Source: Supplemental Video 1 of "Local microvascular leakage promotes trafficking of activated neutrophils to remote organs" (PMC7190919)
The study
The authors use confocal intravital microscopy of the cremaster muscle in living, anaesthetised mice to study neutrophil movement across the walls of small venules and the permeability of those walls to plasma tracers during acute inflammation.

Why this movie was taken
It is part of the basic description of the response to ischaemia/reperfusion. A post-capillary venule of a LysM-EGFP-ki male mouse is filmed after 40 min of ischaemia, once blood flow has been restored. Both panels show the same venule in 3D luminal view. Red: endothelial cell (EC) junctions, labelled in vivo with AF647-anti-CD31. Left panel: GFP-bright neutrophils (green) with EC junctions. Right panel: 75 kDa TRITC-dextran, a plasma tracer injected intravenously 2 min after acquisition began, in blue pseudocolour intensity, with EC junctions. The first frame shows only the red label. The authors added text and dashed boxes to some frames. The printed clock (h:min:s) runs from 0:02:01 to 1:00:02; many file frames are repeats. Scale bar 20 µm.

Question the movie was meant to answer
After reperfusion, how are neutrophils and the dextran tracer distributed in and around the venule, and does this change over time?

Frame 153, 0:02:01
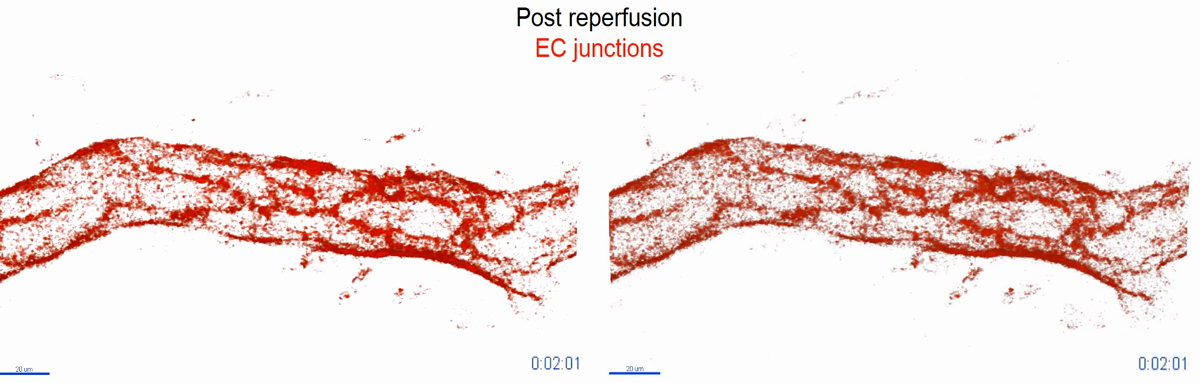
The post-capillary venule is the segment of the microcirculation where leukocytes usually leave the blood and where plasma leaks most readily in inflammation. Its wall is a single layer of endothelial cells, backed by pericytes and basement membrane that are unlabelled here. CD31 sits at the contacts between endothelial cells, so the label traces their borders: elongated cells lie mostly along the vessel axis, joined into a tube roughly 35 µm wide. Sparse CD31 fragments lie outside the wall; they could be neighbouring capillaries or perivascular cells that carry the label, and this frame cannot say which.

In resting venules, VE-cadherin-based junctions hold back most large plasma molecules, and few neutrophils adhere. Restoring flow after ischaemia is known to generate oxidants and chemoattractants that activate endothelium and neutrophils. Neutrophils can then adhere, crawl and squeeze through junctions, while loosened junctions can let plasma macromolecules escape. The experiment follows both: LysM-EGFP neutrophils, and 75 kDa dextran, whose appearance outside the wall would report leakage.

At this moment the venule is already reperfused, and its junctional network is largely traceable. Patchy stretches and small openings in the label cannot be read as open gaps, since CD31 staining and 3D rendering are uneven. Neutrophils and tracer are not displayed yet, so their absence says nothing about adhesion or barrier function.

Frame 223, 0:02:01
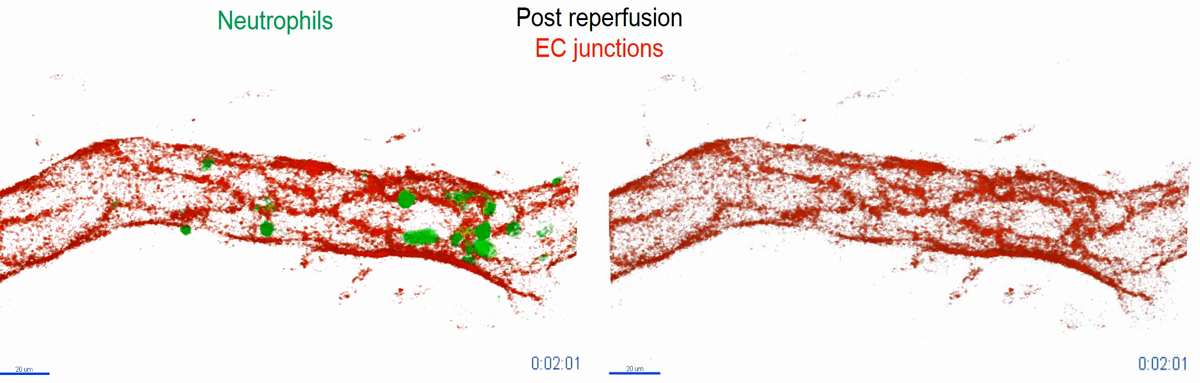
No biological time has passed, since the clock still reads 0:02:01; the LysM-EGFP signal is being faded in and only the brightest cells show so far. They establish that neutrophils are already in this venule soon after flow returned. The bright bodies lie within or against the wall, most of them at one end, where the vessel appears to widen or branch, but a half-opened display cannot give their number or their true distribution.

Adhesion is known to favour sites where shear is disturbed and endothelial selectins, ICAM-1 and chemokines are unevenly presented, so local capture at a branch would be plausible if the cluster holds up. Most of these cells are compact and rounded, as expected of recently arrested cells. One is elongated, about 13 µm long, and could be polarising to crawl or be smeared by movement during the scan.

A single time point cannot separate rolling from firm adhesion. No bright neutrophil lies clearly out in the tissue, though a couple sit at the wall's edge, where their side is uncertain. The dextran is still not displayed, so leakage cannot be judged.

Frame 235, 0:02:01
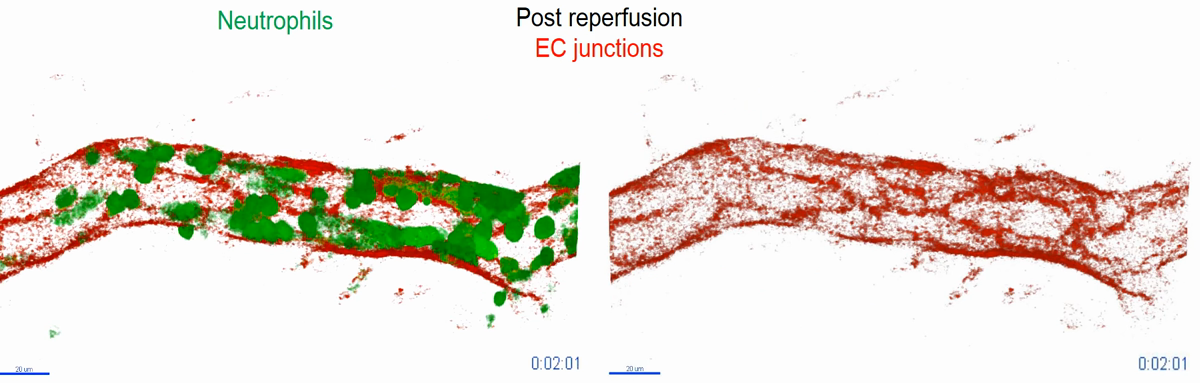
The neutrophils have not multiplied or arrived here: the clock is still 0:02:01, bodies grow in place without travelling, and the CD31 network is identical, so the GFP display is simply being faded in. With weaker signal now shown, the venule holds several dozen neutrophils or merged groups along most of its length, still densest toward the widened or branching end.

Such early accumulation fits rapid capture by activated endothelium, probably through selectins and then β2 integrins binding ICAM-1, but one time point cannot show whether the cells are rolling, arrested or passing. Diffuse, streaked signal may come from cells moving during the scan. Dimmer bodies may lie deeper or include monocytes, which also express LysM-EGFP at lower levels.

A few bodies lie beyond the traced wall near that end; they may be in tissue or in a poorly labelled branch. Dextran remains undisplayed, so leakage is still unknown.

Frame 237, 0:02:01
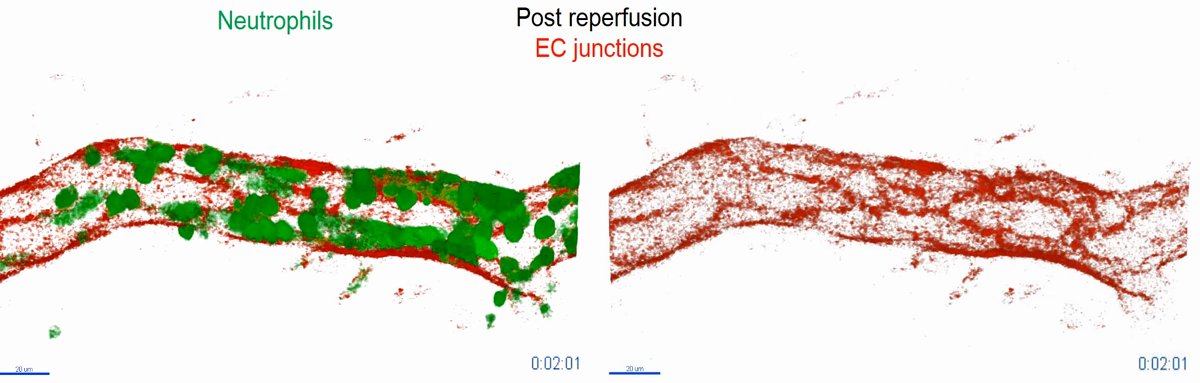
The neutrophils have done nothing new: the clock still reads 0:02:01, every cell body keeps its place and outline, and the CD31 network is unchanged. The GFP display has only been faded in a little further, so weaker signal fills in around the same cells.

What the weaker signal adds is outside the venule. Faint, broken GFP now lies along the CD31 fragments beside the wall, most clearly on a short oblique strand. It is much dimmer and more ragged than the neutrophils. LysM-EGFP is also expressed, more weakly, by tissue macrophages, and perivascular macrophages are abundant along cremaster venules [PMC9672103], so a resident macrophage is at least as likely as a leukocyte held in a capillary; dextran filling would tell a perfused capillary apart. It should not be counted as neutrophils that have crossed the venular wall. The starting state is therefore a venule with many neutrophils still associated with its lumen or wall, and leakage remains unjudged because no dextran is displayed.

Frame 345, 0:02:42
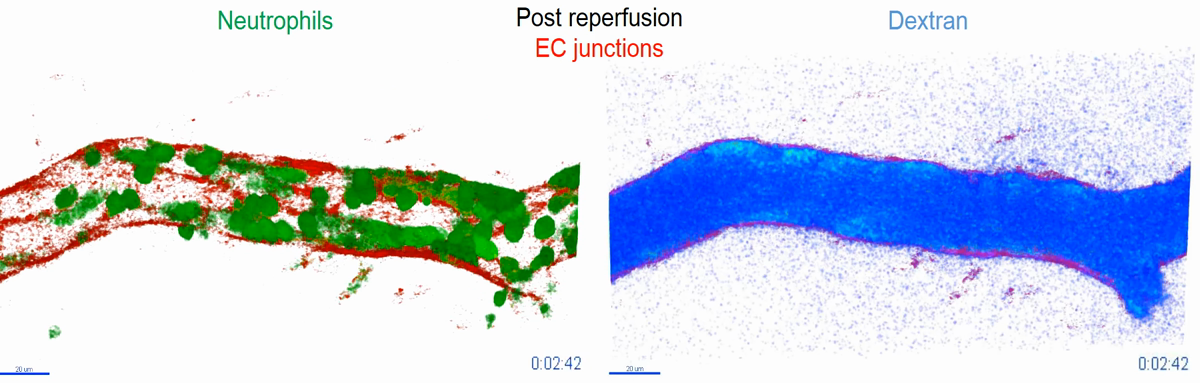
The venule is now carrying the tracer. TRITC-dextran fills the lumen from end to end, bounded closely by the CD31-labelled wall, as expected for a plasma marker minutes or less after intravenous injection. The lumen filled on screen while the clock stood at 0:02:01, so that was a display fade and not flow; plasma mixing is too fast to follow here.

Outside, sparse dextran speckles appear, slightly denser beside the wall near the crowded end. They could be the first leakage, but they emerged as the display range was opened and may be detector noise or background. They serve best as a starting level: most tracer is still retained. The CD31 fragments beside the wall, including the oblique GFP-dim strand, do not fill with the lumen, so they are not well-perfused capillaries; perivascular cells are the likelier reading.

Dextran also fills a short side branch at the widened end. This corrects my earlier uncertainty: some bodies beyond the traced wall there probably lie inside that poorly labelled branch, though at least one sits just outside it. The neutrophils look unchanged over 41 s, suggesting arrested cells, unless that panel is simply a held image.

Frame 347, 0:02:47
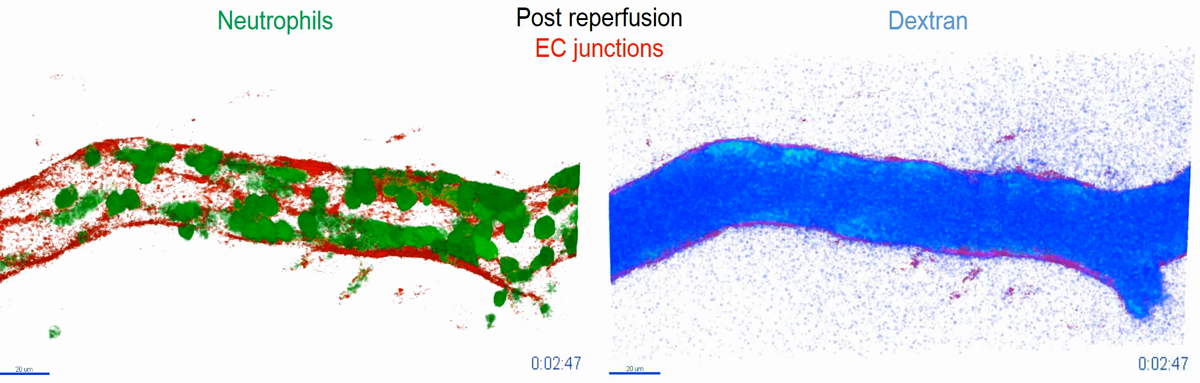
The venule shows no measurable change over these 5 s. The neutrophils, the CD31 outline and even the individual dextran speckles outside the wall keep the same pattern. Detector noise and diffusing tracer would both differ between separate scans, so this is probably one volume shown under an advancing clock. It therefore adds no evidence about leakage rate. It also weakens my suggestion that unchanged neutrophils are arrested, since they may not have been re-imaged.

The standing picture is of plasma dextran largely retained, with its sharp drop in signal still following the endothelial border. Within the lumen, brighter dextran patches lie against the wall at the bend, roughly where neutrophil groups sit. Plasma may linger around adherent cells, but spill-over of strong GFP into the TRITC channel or uneven projection depth could give the same pattern. Being inside the wall, these patches are not sites of leakage.

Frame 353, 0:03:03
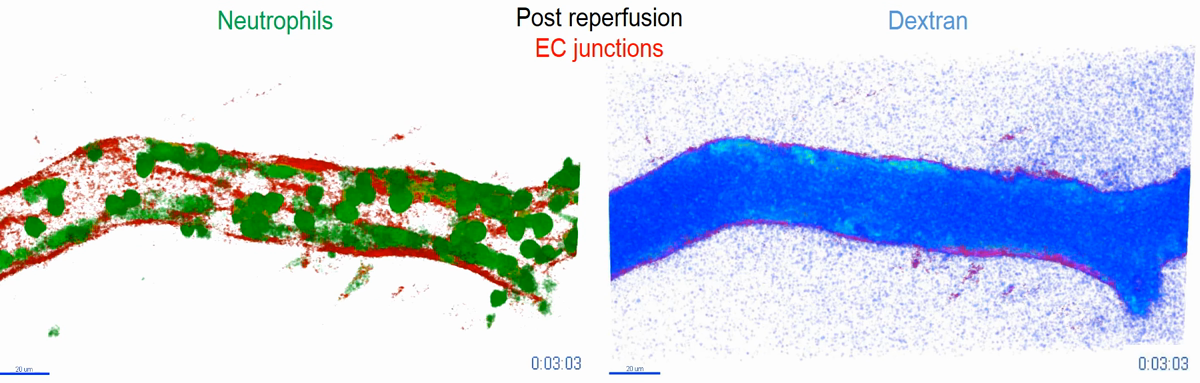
The venule's neutrophils have now rearranged, so this is a genuinely new scan, and it separates stationary cells from mobile ones. At the bend, a touching pair and a single cell by the opposite wall keep nearly the same places, as firmly adherent cells would, probably held by β2 integrins. Around them, a group along the wall has changed shape, and further bodies now occupy the lumen beyond the bend. Crawling, rolling or replacement by new cells could all explain this, since the previous image may date from 0:02:01, leaving up to about a minute for movement.

Two bodies just beyond the CD31 line below the bend persist, the second now clearer. They are candidates for cells crossing or already beneath the endothelium, but no crossing was seen and projection could displace them.

Dextran still fills the lumen sharply, but tissue signal beside the crowded end, on the side of the outer bend, has nearly doubled since the first volume while luminal signal has hardly changed. It is densest against the wall and about half as dense 25 µm away, as tracer leaving this stretch would be. One step could still be background or a neighbouring vessel; a continued rise would favour leakage here.

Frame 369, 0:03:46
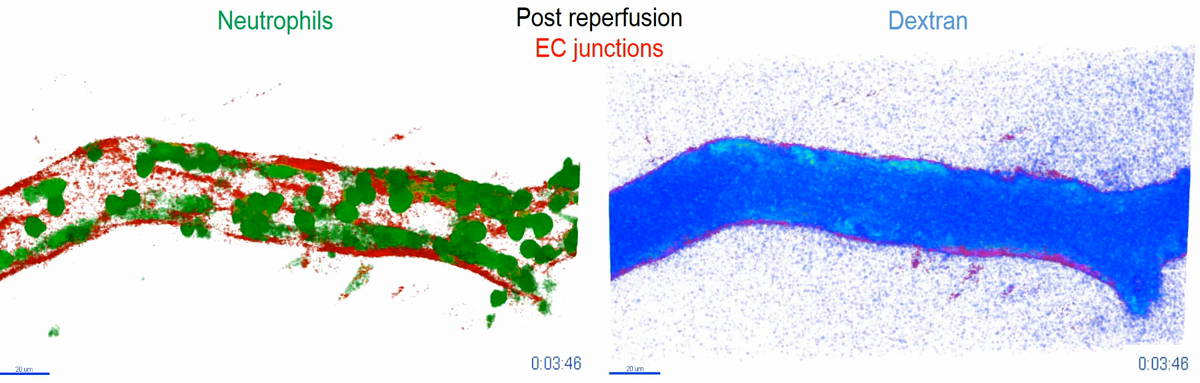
The venule gives no new information over these 43 s. Every neutrophil, the CD31-labelled borders and even the individual dextran speckles in the tissue keep the same pattern, which diffusing tracer and detector noise would not do across separate scans. This is therefore almost certainly the 0:03:03 volume held under a running clock, and it cannot be read as neutrophil arrest or as a stable barrier.

The repeats suggest that real volumes come about a minute apart, so the rearrangement noted at 0:03:03 probably took about that long. In other venules, crawling neutrophils cover roughly a cell diameter in that time and could be followed from scan to scan, whereas rolling cells move tens of micrometres per second and could not. The pair that kept its place at the bend is still best explained by firm adhesion. Dextran remains largely within the lumen, and any leakage must be judged against the next new volume.

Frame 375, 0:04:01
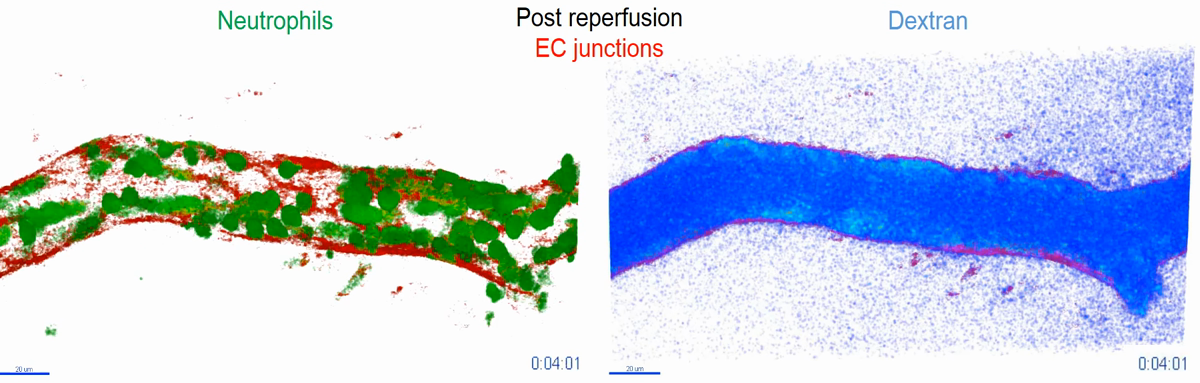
The venule is holding a small set of neutrophils firmly while others are replaced or move on. This is a new scan, 58 s after the last real one (0:03:03), which supports the one-minute interval. The touching pair at the bend and the single cell by the opposite wall keep their places through another scan, as expected of integrin-mediated arrest. Nearby, the continuous group along the wall has given way to separate cells, and new axial streaks of about 20–25 µm lie upstream or downstream of the pair. Such lengths exceed one neutrophil, so they are probably rows of cells or cells carried by flow during the scan.

Neutrophils at the wall below the bend have changed shape and shifted by a few micrometres. They sit on the CD31 line, so my earlier "just beyond" overstated their position; crossing is unproven.

Dextran keeps rising in the tissue around the crowded end, on both sides, while luminal signal stays level. Signal remains densest against the wall on the outer-bend side, so slow leakage from this crowded stretch is becoming the best reading. Inside, the brighter dextran patches have redistributed, partly alongside the neutrophils, so cell-related signal or GFP spill-over remains plausible there.

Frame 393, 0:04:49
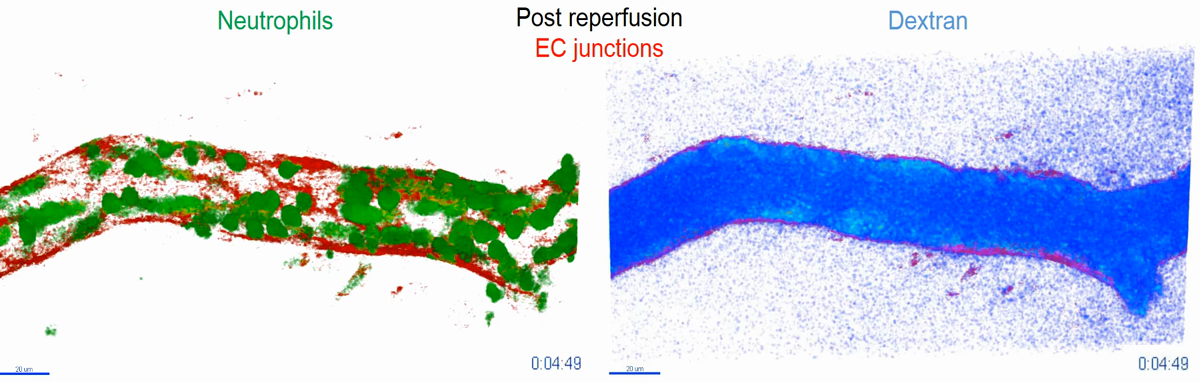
The venule shows no new behaviour over these 48 s. Every neutrophil, the CD31-labelled borders and the individual dextran speckles in the tissue keep the same pattern, so this is almost certainly the 0:04:01 volume held under a running clock. It says nothing more about which neutrophils are arrested or whether the barrier is stable, and a new scan would be expected near 0:05:00.

The held volume does help with the tissue dextran near the crowded end. Tracer leaking from this venule should be densest against its wall and thin out with distance, at least early on. On the outer-bend side the signal does this, though gently: it falls by about a third from the CD31 border to 25–30 µm away. Together with its rise over the last two real scans, this favours slow leakage along that stretch. The shallow slope means a vessel outside the volume could add to it, and tracer of this size should spread over such a distance within about a minute.

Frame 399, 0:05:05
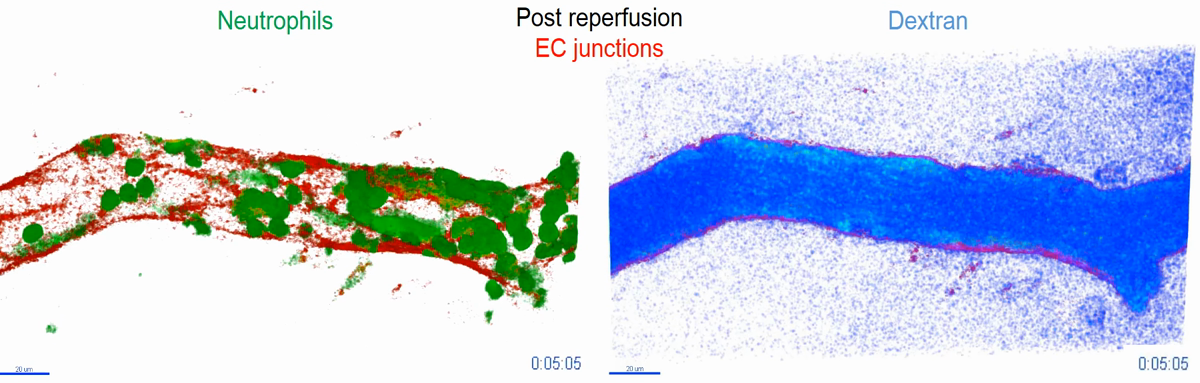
The venule has cleared much of its moving neutrophil traffic at the bend while keeping the adherent cells. This is a new scan, 64 s after the last real one. The long axial streaks there are gone, which favours cells carried along during the scan over rows of arrested cells. The touching pair remains in place for another minute, now extended by a third compact cell, consistent with firm integrin-mediated adhesion. Another rounded cell persists nearby, while its larger merged neighbour has gone. The single cell by the opposite wall has shifted about 5 µm or been replaced, so it may be crawling.

The crowded end stays packed, so the loss is local. The neutrophil at the wall below the bend persists too, but its side remains unresolved.

Dextran is still mostly intraluminal, but the wall is now leaking in more than one way. Around the crowded end, diffuse tissue signal is about three times its starting level. Outside the bend, a faint new haze appears hard against the endothelial border, where there was almost none a minute ago, as a small focal opening would give. Small denser patches also appear outside the crowded end; one matches a dim, fixed GFP body, so a perivascular cell may be taking tracer up.

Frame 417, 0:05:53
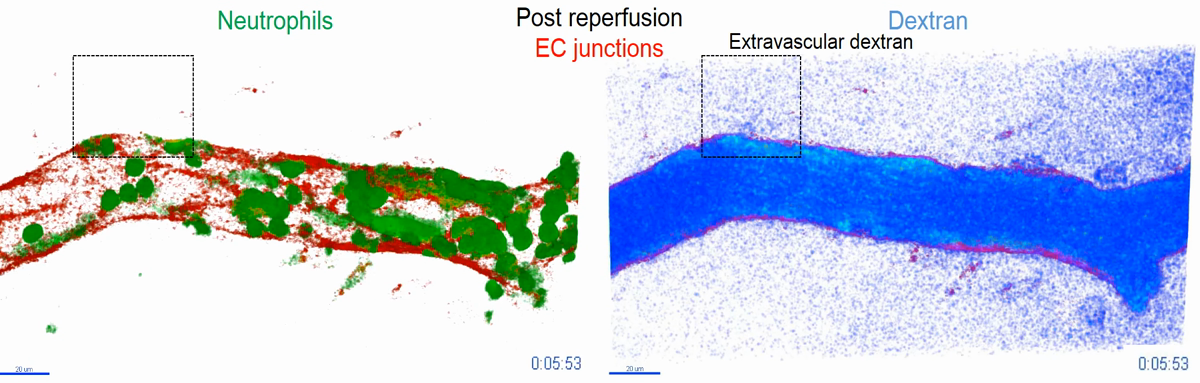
The venule has not been re-imaged: neutrophils, CD31 borders and tissue speckle match 0:05:05, so the new element is the authors' box, labelled "Extravascular dextran", on the outer side of the bend. Inside it, the faint dextran haze seen at 0:05:05 lies just beyond the endothelial border, densest against the wall and about half as strong 10 µm out.

That gradient is what a small focal leak should produce, and no GFP body overlies it, so spill-over is unlikely. The site lies between two wall-associated neutrophil groups, where dextran inside the lumen is also brighter. Neutrophils at the wall could be loosening VE-cadherin contacts locally, but reperfusion mediators could open junctions without them, and proximity cannot decide. The CD31 line looks thin there, which does not prove a gap. Most tracer remains in the lumen; growth of the haze in later scans would confirm leakage.

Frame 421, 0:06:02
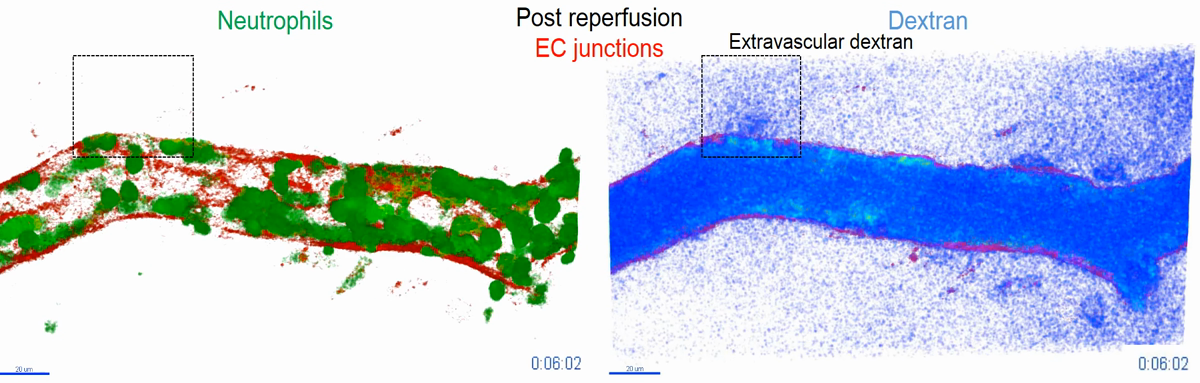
The venule's focal leak at the bend is growing. In this new scan, about a minute after the last real one (0:05:05), the extravascular dextran haze has more than doubled and can be followed about 20 µm from the endothelial border, still strongest against the wall. It has risen more than the surrounding tissue speckle, as expected if 75 kDa tracer passes a locally loosened junction faster than it disperses. Tissue around the crowded end has also kept filling, to nearly four times its starting level on the outer-bend side, again densest at the wall. The venule is therefore leaking both at a point and, more diffusely, along the stretch most crowded with neutrophils.

Neutrophils persist at the wall on both sides of the bend leak, yet none lies in the tissue beyond it. A completed breach by a neutrophil is therefore not needed to explain the leak, although wall-associated cells or reperfusion mediators could be opening the junction.

At the bend, the original pair holds its place while the third cell has gone, so that contact was brief. Elongated bodies fill the lumen again: the clearance at 0:05:05 was a temporary lull in traffic.

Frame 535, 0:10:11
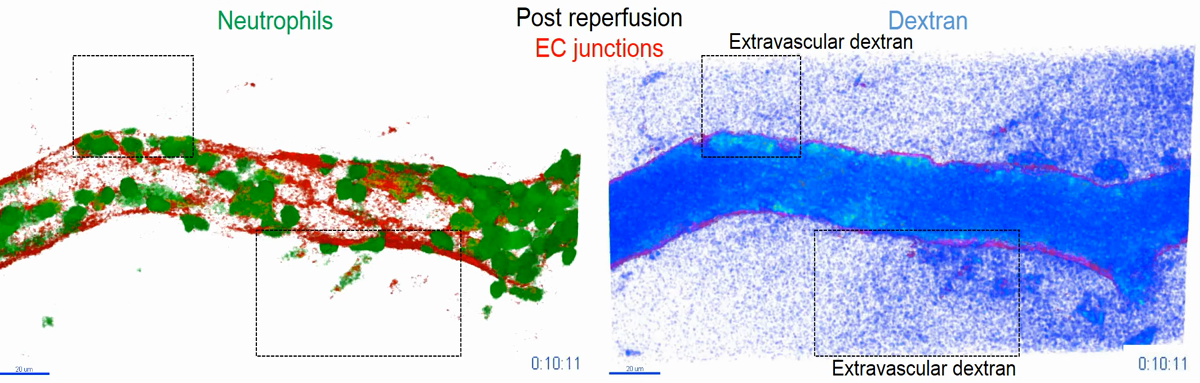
The venule's leaks run on different clocks. The bend leak was brief: its haze, still growing at 0:06:02, is already much weaker at 0:07:04 and then stays near the level of the surrounding tissue. Dextran of this size should disperse over 10 µm in seconds to tens of seconds, so lasting haze needs continuing supply; its loss suggests the junction resealed. As it fades, tracer escapes through the opposite wall nearer the crowded end: faint at 0:07:04, clear at 0:08:06 and strongest at 0:09:02, densest at the wall. That haze has since thinned, leaving denser patches near the CD31 fragments, perhaps tracer held in cells or matrix. On the outer-bend side of the crowded end, by contrast, tissue signal rises until 0:07:04 and then holds, so supply and loss there are roughly balanced.

Neutrophils remain at the bend wall after that leak fades, so their presence alone does not keep junctions open. At the second boxed site, one small body projects beyond the CD31 border throughout, and another now lies stretched along it. Either could be crossing, but neither is clearly free in tissue. Midway along the venule, the large luminal groups have mostly broken up, while the crowded end remains packed.

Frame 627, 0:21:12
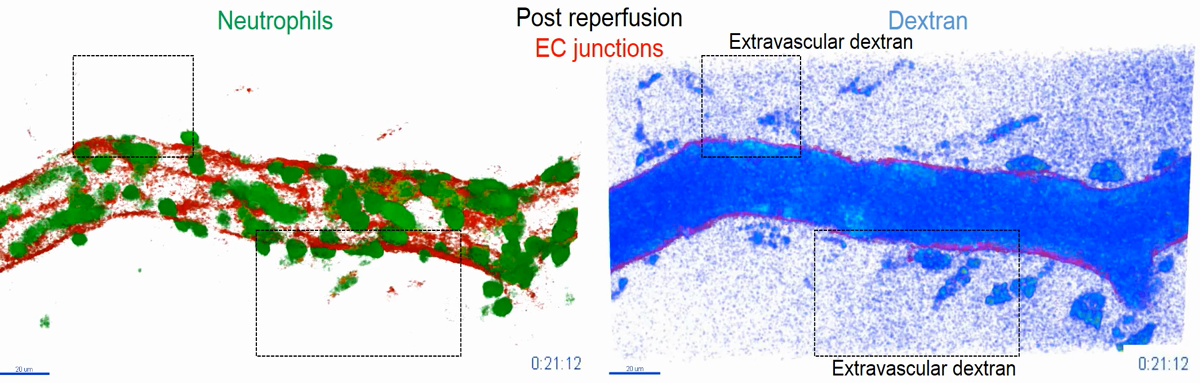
The venule's leakage has stopped growing, and escaped tracer is increasingly concentrated in cell-sized bodies. Diffuse dextran at the second boxed site thins early; on the outer-bend side of the crowded end it persists until about 0:18 and then declines, so that stretch leaks longer or drains more slowly. Part of the step at 0:11:08 is not clearance, because luminal signal dims in the same scan. Discrete bodies beside the wall meanwhile sharpen, brighten and stay in place. Most lack bright GFP, some carry CD31 label, and none filled with the lumen, so they are probably perivascular macrophages, which take up circulating dextran in other tissues [PMC10733632]. The oblique GFP-dim strand is one of them.

Neutrophils gather at or just beyond the endothelial border, so GFP area outside the wall clearly rises. Along the wall in the lower box, about two compact bodies become a row of four, and others project from the opposite wall by 0:19:03. Probably they have breached endothelium and paused beneath pericytes and basement membrane. No rise in tissue dextran accompanies them, suggesting junctions seal around crossing cells, as reported elsewhere [PMC4737874]. Luminal crowding peaks near 0:14:15, falls to half by 0:19:03, then partly returns.

